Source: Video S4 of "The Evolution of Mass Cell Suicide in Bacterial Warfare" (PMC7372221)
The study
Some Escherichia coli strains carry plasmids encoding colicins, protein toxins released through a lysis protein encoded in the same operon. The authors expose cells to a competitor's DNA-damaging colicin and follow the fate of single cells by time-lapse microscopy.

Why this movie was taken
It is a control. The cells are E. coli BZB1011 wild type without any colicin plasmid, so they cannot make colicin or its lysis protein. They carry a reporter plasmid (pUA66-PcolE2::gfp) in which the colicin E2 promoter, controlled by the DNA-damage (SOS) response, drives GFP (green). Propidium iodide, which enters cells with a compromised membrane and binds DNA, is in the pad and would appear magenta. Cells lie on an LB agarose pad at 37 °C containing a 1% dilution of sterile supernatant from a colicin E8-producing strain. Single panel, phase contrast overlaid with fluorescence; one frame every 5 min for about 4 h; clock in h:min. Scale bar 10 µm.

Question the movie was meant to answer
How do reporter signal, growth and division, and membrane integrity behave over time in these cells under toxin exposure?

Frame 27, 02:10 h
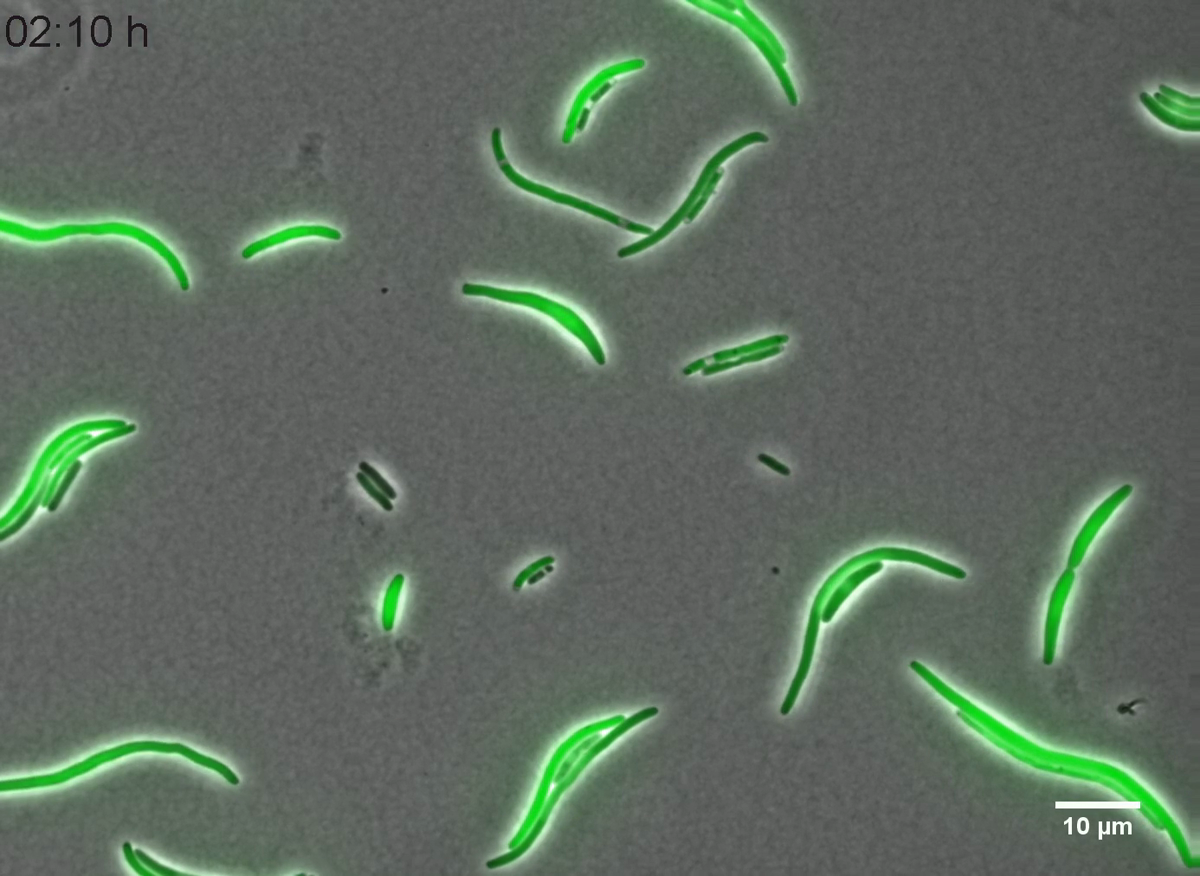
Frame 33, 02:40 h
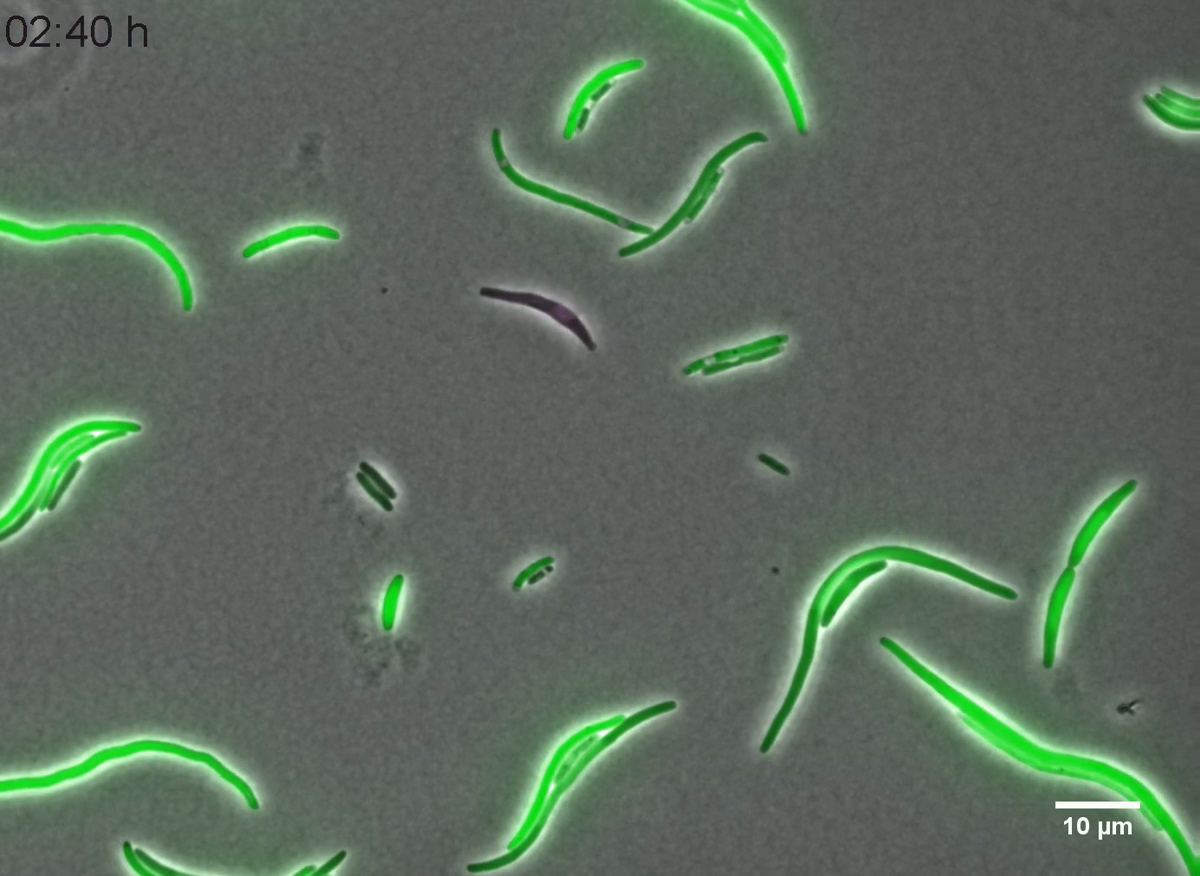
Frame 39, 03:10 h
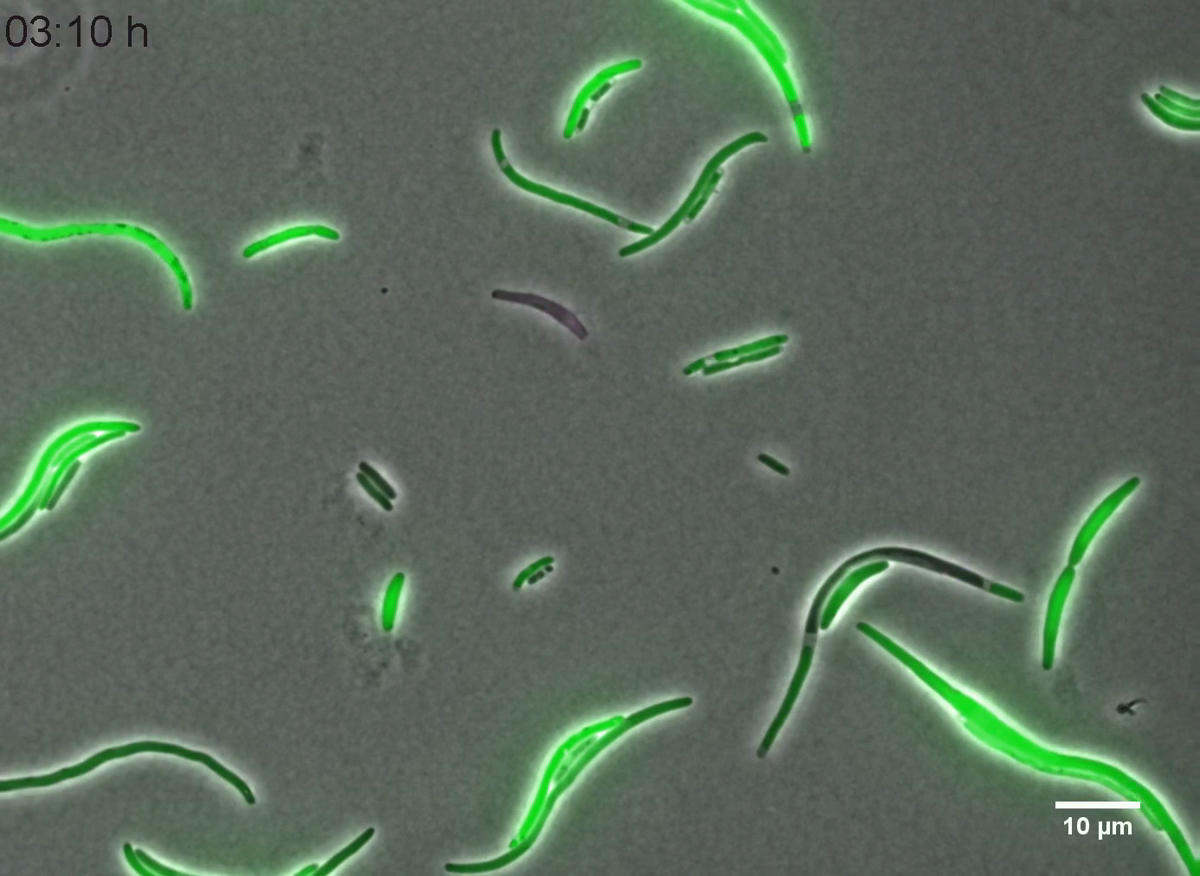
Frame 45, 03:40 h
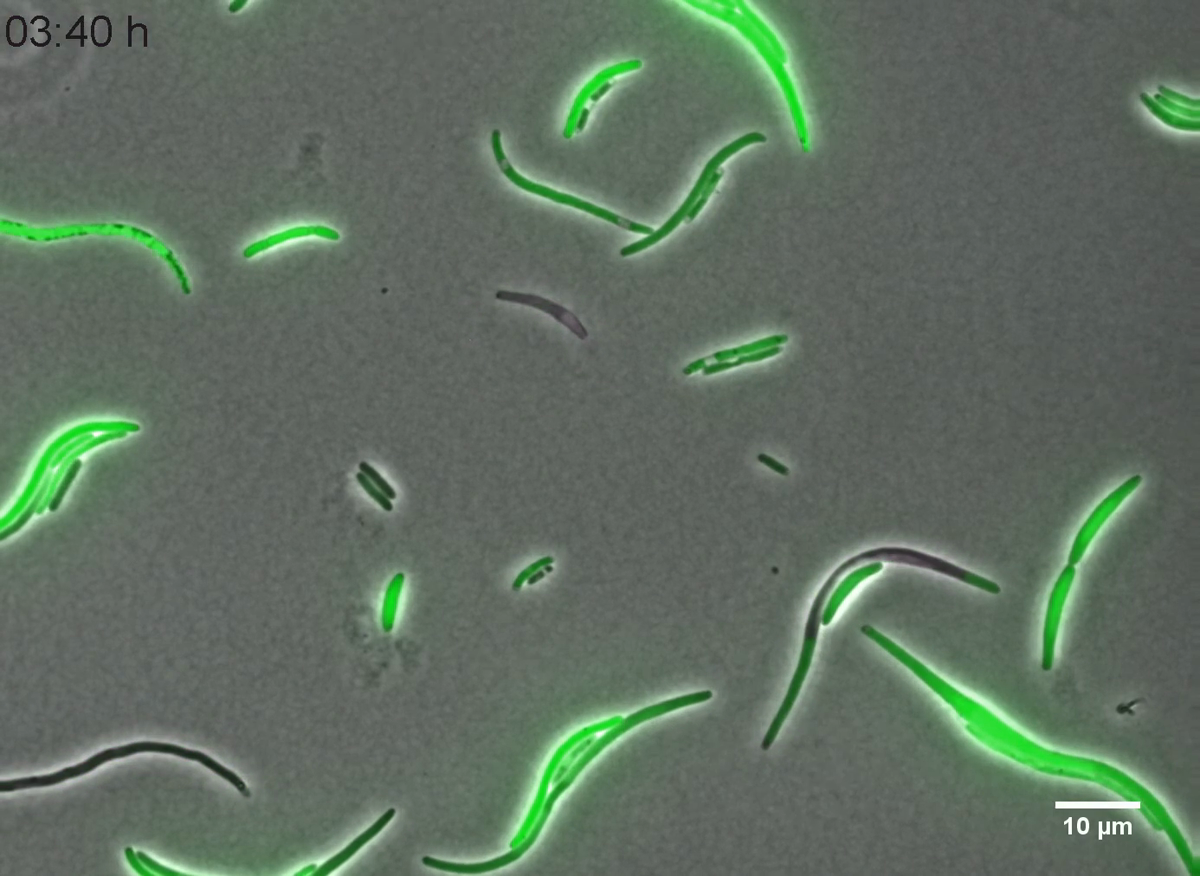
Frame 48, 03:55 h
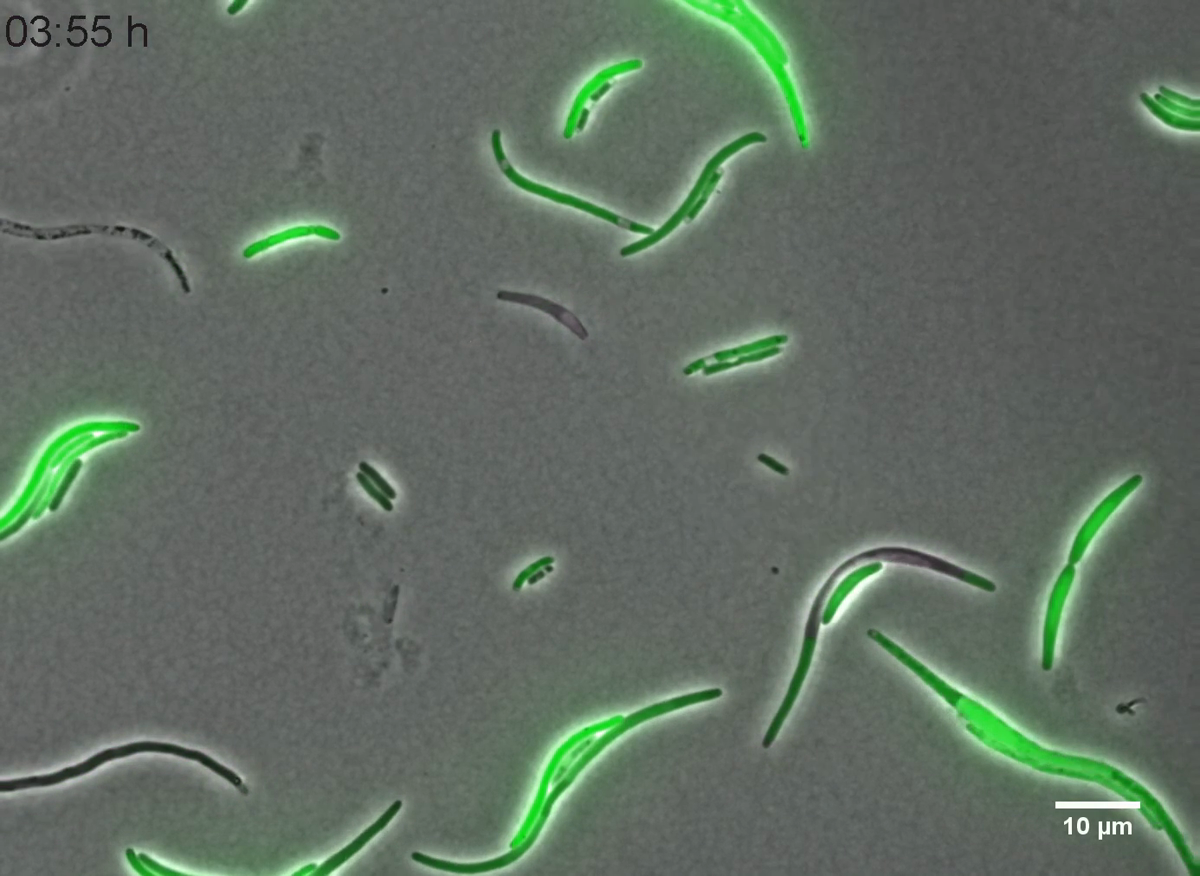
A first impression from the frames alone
One undivided filament dies by compartments, with sharp stable boundaries at former gaps. The middle loses nearly all GFP between about 03:00 and 03:10 and later takes up propidium iodide, while both ends keep GFP for 45 min or more. Soluble GFP should mix along an open filament within minutes, so barriers must be present. They remain after the pale gaps close at 03:25, so the gap is not the barrier. No constriction was visible during growth to about 49 µm. Either the inner membrane split and resealed during retraction, or cryptic septa existed despite the SOS division block. Such compartments could let part of a damaged filament outlive the rest.

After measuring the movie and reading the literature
One bacterial filament leaks in sections
In one undivided E. coli filament under toxin attack, two gaps opened inside the cell and then the middle section leaked and took up a death dye while both ends kept most of their contents for at least 45 minutes.

First, what is missing: nothing in this video can show what the barriers are. That needs a membrane dye or bleaching. It is also one filament. Of five cells that lost GFP, four emptied whole and one emptied in sections; of three other movies, none repeats it.

Within that limit the observation holds. The filament grew from one cell without visible division to 49.4 um at 02:50 and then stopped. At 02:55 two pale gaps opened, 13.5 um from one tip and 3 um from the other, while the middle still held all its GFP. The middle then drained from 121 to 62, 24 and 13 display units in 15 minutes. From 03:05 the left end stayed flat (58 to 56) for 50 minutes; the right end slipped from 59 to 52 and ended at 44. When the gaps closed at 03:25, the GFP steps remained. The middle then took up propidium to a level like that of a filament that had lysed earlier.

A gapless neighbour that leaked at about the same time lost GFP evenly along its length, so the test filament must have been partitioned by about 03:05. Before the gaps there was no step and no neck at either site, although the same width test finds a neck in a visibly constricted neighbour. A thin septum could still escape it.

Three results cut against a simple story. Both ends lost about a quarter to a third of their signal between 02:50 and 03:05, which glow does not explain, so sealing may have been late or leaky. GFP was not flat along the filament beforehand. And gaps usually do nothing: of three other gapped long filaments, two kept GFP on both sides and one is ambiguous.

I favour plasmolysis-like retraction that split and sealed the cytoplasm, at about 0.6, with hidden septa at about 0.25. Whether ends outlive the rest is untested; they do not grow. Clustering of events near 02:55 leaves room for a field-wide trigger.

The paper scores cells whole. Its trace for this control stops near 125 minutes, before the event, and Figure 2B shows a gap without comment. Figure 4A does report a few percent of wild-type cells as PI-positive. The nearest opened work is membrane-separated segments in Streptomyces (PMC4990651), with plasmolysis bays in shocked E. coli second (PMC8418109). What remains is one clear example combining two known phenomena.

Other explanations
1. Cryptic septa or closed cross-membranes present before 02:55 (about 0.25). Test run: narrowing. A visibly necked neighbour gives minimum/median width 0.39-0.60 (frames 20-40); the test sites in frames 32-35 give 0.94-0.95, so no neck. Test run: prior GFP step. Slope at the sites was 7-12 per um in frames 32-35, against 26-59 (left) and 24-34 (right) in frames 42-48. Neither excludes a thin flat septum with equal GFP on both sides. Early loss of end signal speaks mildly against fully closed walls.
2. An unfinished division site acts as the weak point for retraction. Not separable here; two positions (about 0.28 and 0.94 of the length) cannot test a placement rule. Contained in the 0.6 and 0.25.
3. End GFP bound to aggregates (about 0.05). Against: smooth end signal and free loss in the bottom-left filament. Not tested by bleaching.
4. A chain of cells or overlap with the partner (about 0.05). Against; both boundaries lie outside the partner.
5. Imaging artefact or bleaching (about 0.02). Against: checks.
Trigger, separate question: gaps or leak onset cluster near frame 36 in four filaments, so pad drying or light stress is possible; another filament keeps growing.

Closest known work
Nearest opened: PMC4990651 (passages read). Young Streptomyces hyphae carry PI-permeable beside PI-impermeable segments, divided by cross-membranes, some without detectable wall and formed without FtsZ. Same: sharp permeability barriers within one filament. Differs: a naturally compartmented organism, no retraction gap before leakage.
PMC8418109 (passages read): imposed hyperosmotic shock in E. coli gives pale plasmolysis bays, growth arrest and shrinkage. Same: gap, arrest, shortening. Differs: imposed shock, no sectional leakage in the passages read.
Abstract only: PMC8386018, tip plasmolysis in envelope mutants; PMC9233674, filaments with unstable FtsZ rings.
Left as new: one E. coli filament, filamented by a DNA-damaging colicin, that leaks by section after internal gaps open. From memory and unverified: older plasmolysis-bay work and peptide attack on one half of a septating cell; searches 33, 36 and 37 did not return these, so absence from print is not established.

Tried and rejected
- First centre line jumped to the partner and gave a false green middle; replaced in a check.
- PI box for the early-lysed filament caught background and then no pixels; redone with a working positive control on few pixels, 21-143.
- Frames 30-31 left out of the left-site step and neck tests: slope 17 and width ratio 0.80 at frame 30, where the 9-16 um window reaches the partner's edge.
- The GFP profile was not flat before the gaps (about 75-90 at the ends, 120 in the middle). Freely mixing GFP should be flatter; width and partner glow may add to it, but this is unexplained.
- Bottom-right filament: gap at frames 36-38 and a later step, but a second cell overlaps and green nears saturation; counted as ambiguous.
- Top filament: gap opens and closes, no side empties. Two-gap filament: gaps from frame 20 to the end, GFP kept on both sides.
- S3 central PI patch: whole cell lost GFP at once; not sections.
- S3 green-beside-magenta: judged by eye to be separate cells; not measured.
- Survival of the ends: not testable, no growth after 02:55.

